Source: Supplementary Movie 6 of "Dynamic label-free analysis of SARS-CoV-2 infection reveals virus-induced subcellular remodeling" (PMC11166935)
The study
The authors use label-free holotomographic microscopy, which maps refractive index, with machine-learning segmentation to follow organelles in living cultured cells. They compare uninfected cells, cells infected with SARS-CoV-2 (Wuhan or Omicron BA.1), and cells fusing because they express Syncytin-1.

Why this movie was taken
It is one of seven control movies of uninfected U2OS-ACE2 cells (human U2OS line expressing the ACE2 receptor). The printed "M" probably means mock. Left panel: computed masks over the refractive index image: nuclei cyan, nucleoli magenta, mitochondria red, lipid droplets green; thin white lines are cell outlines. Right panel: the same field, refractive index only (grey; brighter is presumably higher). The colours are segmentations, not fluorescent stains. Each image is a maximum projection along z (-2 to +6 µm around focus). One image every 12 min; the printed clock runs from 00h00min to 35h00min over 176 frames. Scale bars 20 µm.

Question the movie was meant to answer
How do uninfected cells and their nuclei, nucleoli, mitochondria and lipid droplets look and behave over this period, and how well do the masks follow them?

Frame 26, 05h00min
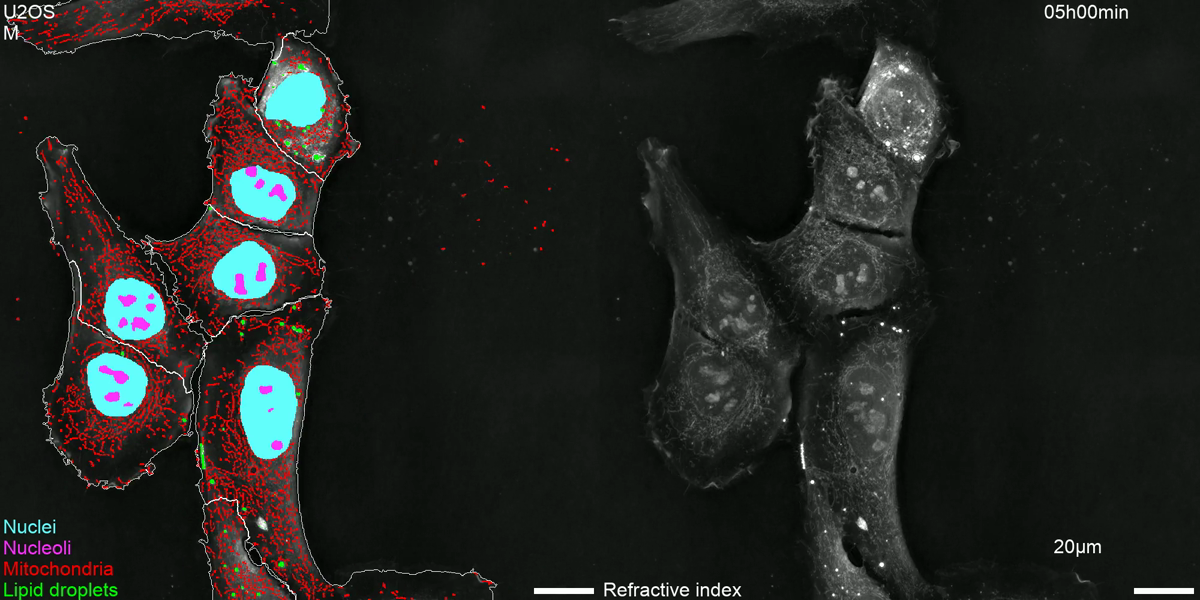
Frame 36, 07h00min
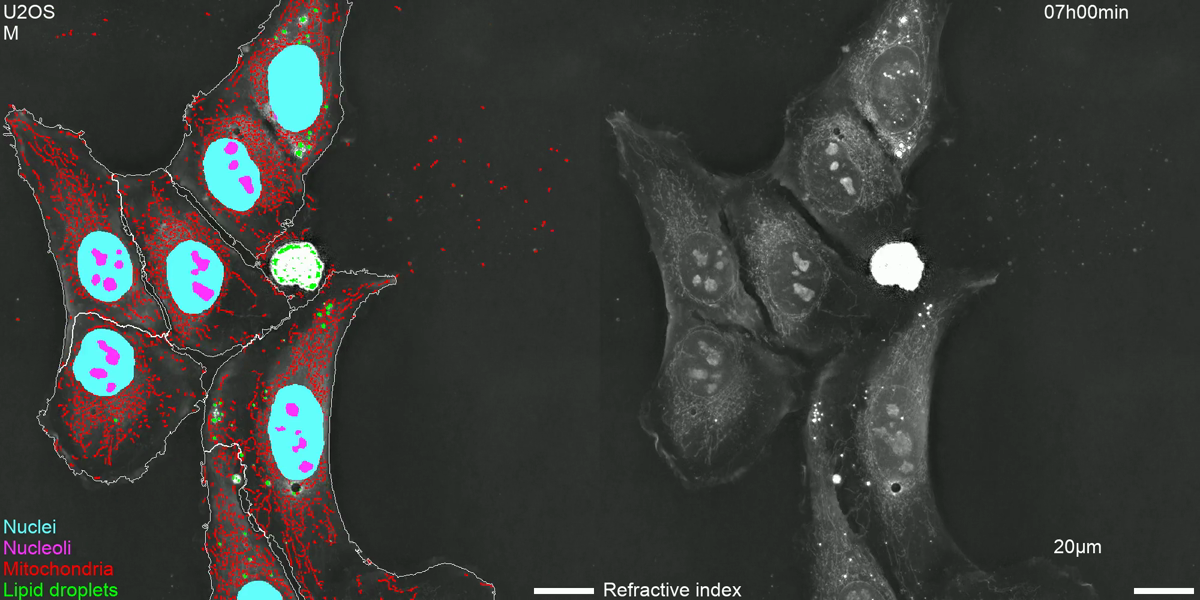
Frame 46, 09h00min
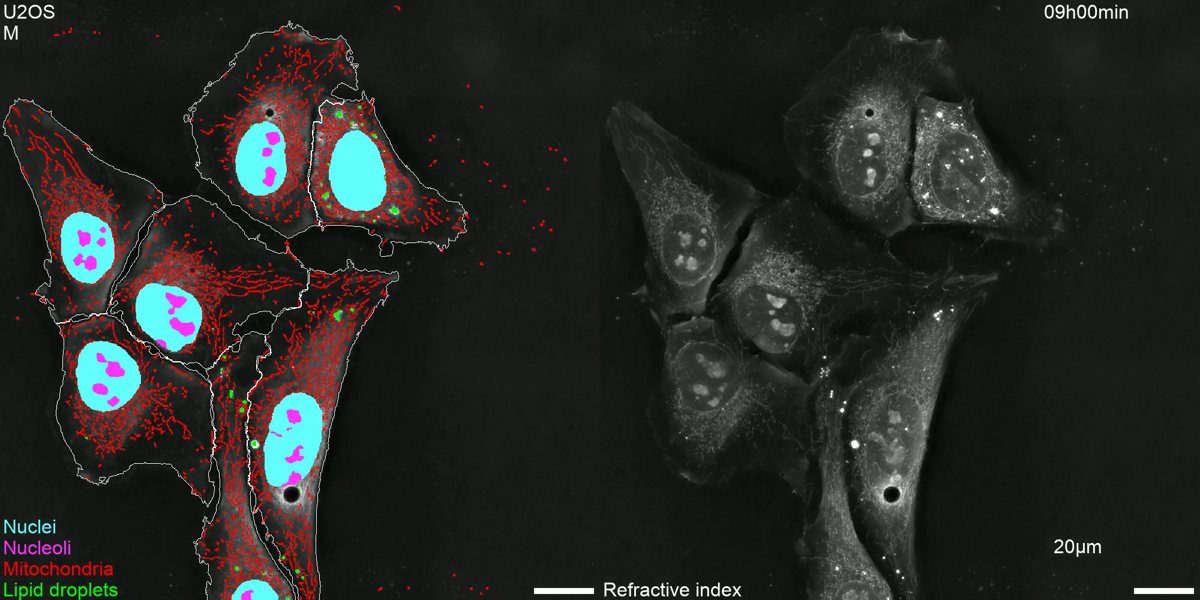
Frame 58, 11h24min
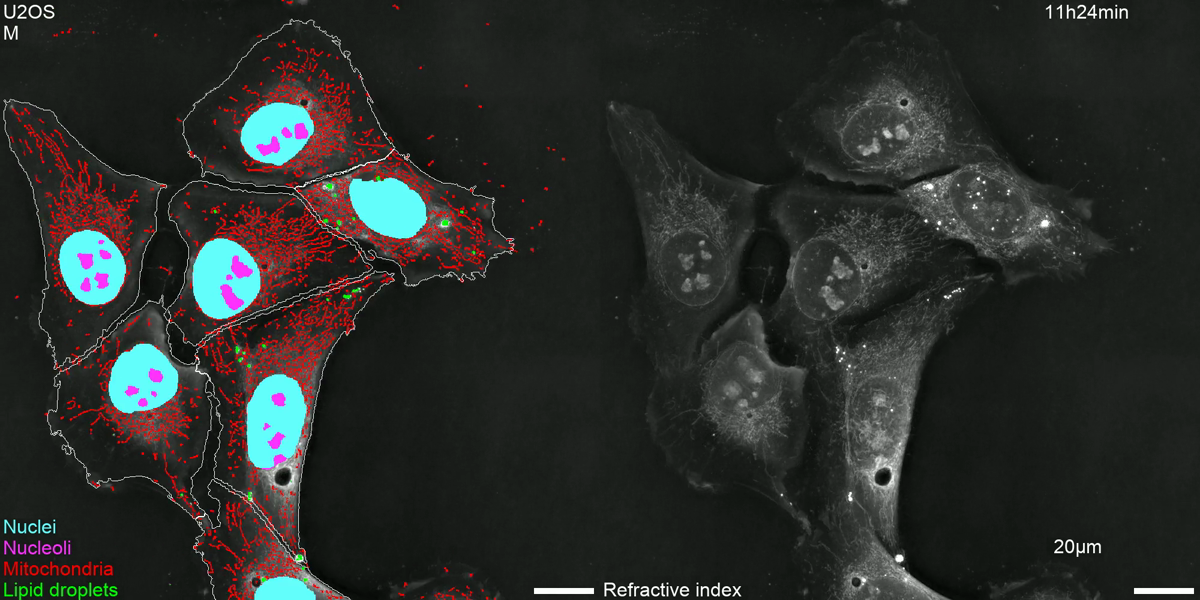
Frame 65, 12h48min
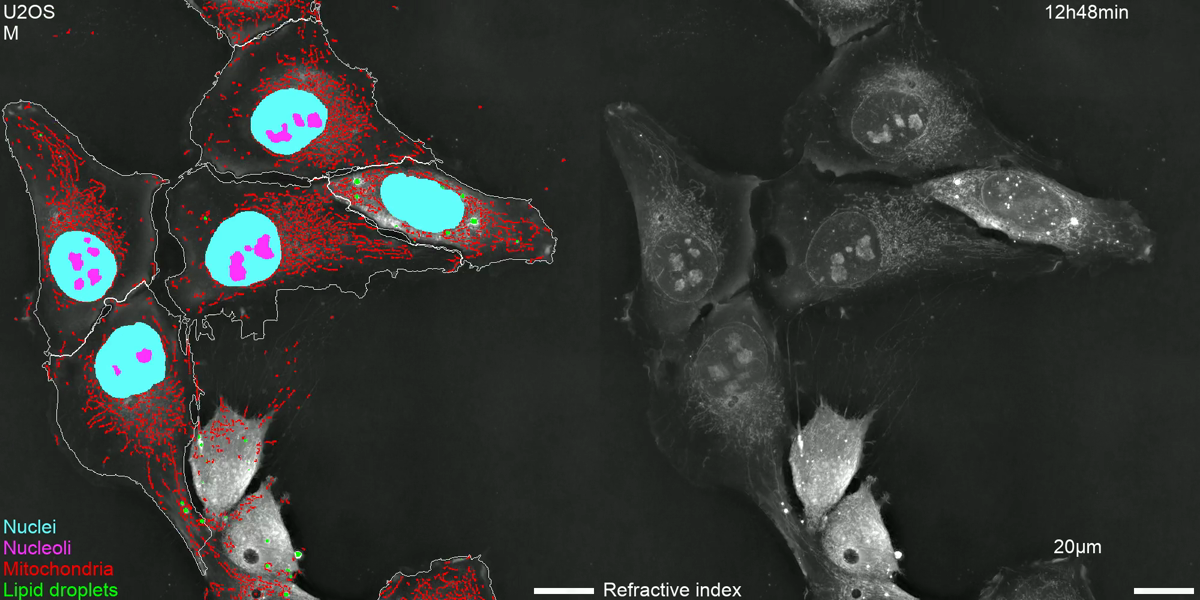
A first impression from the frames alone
Droplet mask probably picks up midbodies and long-lived midbody remnants at sister seams. Seen: a small dense spot called as a lipid droplet sits at the bridge or seam between sisters after several divisions. It lies between the two spheres at 04h00, between the 16h24 daughters from about 17h12, between the 17h36 daughters at 18h00, and at the last contact of the large cell's daughters at 27h24. Similar calls recur near that last seam until about 33h, and near the 17h36 sisters' seam for many hours. Known: midbodies are compact and protein-dense, and remnants can persist for hours. Inference: some isolated droplet calls are midbody remnants, so droplet counts in dividing controls would be inflated compared with non-dividing or fusing cells. If so, refractive index might allow label-free tracking of remnant fate. Continuity of each spot between sampled frames is not proven.

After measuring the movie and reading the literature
Cell-division leftovers sometimes get labelled as fat droplets
In label-free refractive-index movies of dividing uninfected human cells, the software's "lipid droplet" label landed on a dense speck formed in the bridge between new daughter cells, most likely the midbody, in 8 of 15 divisions scored, and in one cell it followed that speck for about seven hours.

Limits first: these movies have no midbody or lipid marker, and the test of whether droplet calls are enriched at sister seams did not succeed. Over seven divisions the sister corridors exceed non-sister corridors by 0.14 on average (p = 0.07), falling to 0.07 without the best division. A droplet call at a seam is therefore not, by itself, evidence of a remnant.

What survives is narrower. When a cell divides, its daughters stay joined by a thin bridge holding a dense protein plug, the midbody. In 8 of 15 scored divisions a compact bright spot is seen in this bridge, or at the daughters' first contact, in the unmasked panel and is repeatedly labelled a lipid droplet: 3 of 7 in this movie, 4 of 5 in movie 5, 1 of 1 in movie 7, 0 of 2 in movie 1. In movie 20 a spot sits on the stalk and stays with it for two hours; that movie has no masks and is stamped Wuhan.

Of the reader's four divisions, three hold. The 27h12 spot is called in nearly every frame from 138 to 174 and visible without a break for seven hours. The 16h24 and 17h36 spots hold for 1.8 and 1.6 hours, then identity becomes uncertain. The 04h00 case fails: brief calls, no distinct spot, nothing lasting. The 16h36 division shows no bridge spot, and the 18h36 spot is called in one frame only.

The best explanation is a midbody accepted by a detector that relies on refractive index, signal distribution and roundness. This is inference from place, number and shape. A real droplet trapped in the bridge remains possible for single cases.

The paper does not mention midbodies in its text or review file, and the figures opened (1 to 4, Supplementary 3) do not show them as a source of error. Infected cells reach droplet masses tens of times above controls, so the main conclusion is unlikely to be affected. Whether control counts are inflated was not measured.

The nearest known work shows labelled midbodies being taken up and, in part, degraded within hours. What is left as new is the misdetection in a refractive-index droplet assay, and one cell in which the spot becomes round and brighter about five hours after division and disappears two hours later. Uptake and degradation would fit, but a spot exchange or loss from the projection could look the same.

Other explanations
1. True lipid droplet in the bridge, about 0.1 for the bridge spots. For: paper's droplet precision is 0.90; D is round at 163-172. Against: one central spot forming at the bridge in 8 divisions, irregular or rod shape for hours.
2. Chance position of ordinary droplets: about 0.05 for the 8 bridge spots, at least 0.5 for A and for late isolated seam calls. For: non-sister rate 21.5%, per-division test p = 0.07.
3. Spot exchange in D at 161-163 (remnant replaced by a droplet or lysosome), about 0.2. For: shape and brightness change. Against: small steps (3-7 px) and no second comparable spot nearby.
4. Loss of D at 174-175 from the projection range, masking by brighter cytoplasm or display scaling rather than degradation, about 0.4. For: frame brightness shifts at 164-176 and local background is higher. Against: the spot fades while the background does not rise.
5. Cell-edge sheets or retraction fibres: explain the bright sheets in A at 28-31, not compact spots.

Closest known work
Nearest opened: PMC6639393 (passages): midbodies are taken up by interphase cells; some are degraded within hours, 57% of 14 remain at 16 h. Same: persistence for hours, then loss in some. Differs: GFP-labelled purified midbodies in HeLa, no RI.
PMC7525647 (passages): remnants in HeLa and U2OS, removed by autophagy; fixed, CEP55-marked counts.
PMC6922317 (passages): earlier holotomography of droplets and of dividing stem cells; no match for midbody.
Abstracts only: PMC5087666 and PMC7994562 (remnant phagocytosis, secretion); PMC13715356 (droplet counts in osteosarcoma cells depend on the pipeline); PMC12622439 (RI thresholds lack specificity for droplets).
Left as new: that a commercial RI droplet detector labels bridge spots in 8 of 15 scored divisions, and one seven-hour label-free track. That midbodies are dense in phase optics is recalled knowledge, not checked.

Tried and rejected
Lasting remnant at the 04h00 seam: rejected. Seam calls in general as remnants: not supported. Continuity of the 17h36 spot across frames 99-102: not accepted. Large effect on the infection result: unlikely on the scale of Fig. 4B. Count inflation compared with non-dividing or fusing cells: not tested. Movie 20 as uninfected control: rejected. Literature searches returned no abstract reporting midbodies scored as droplets.

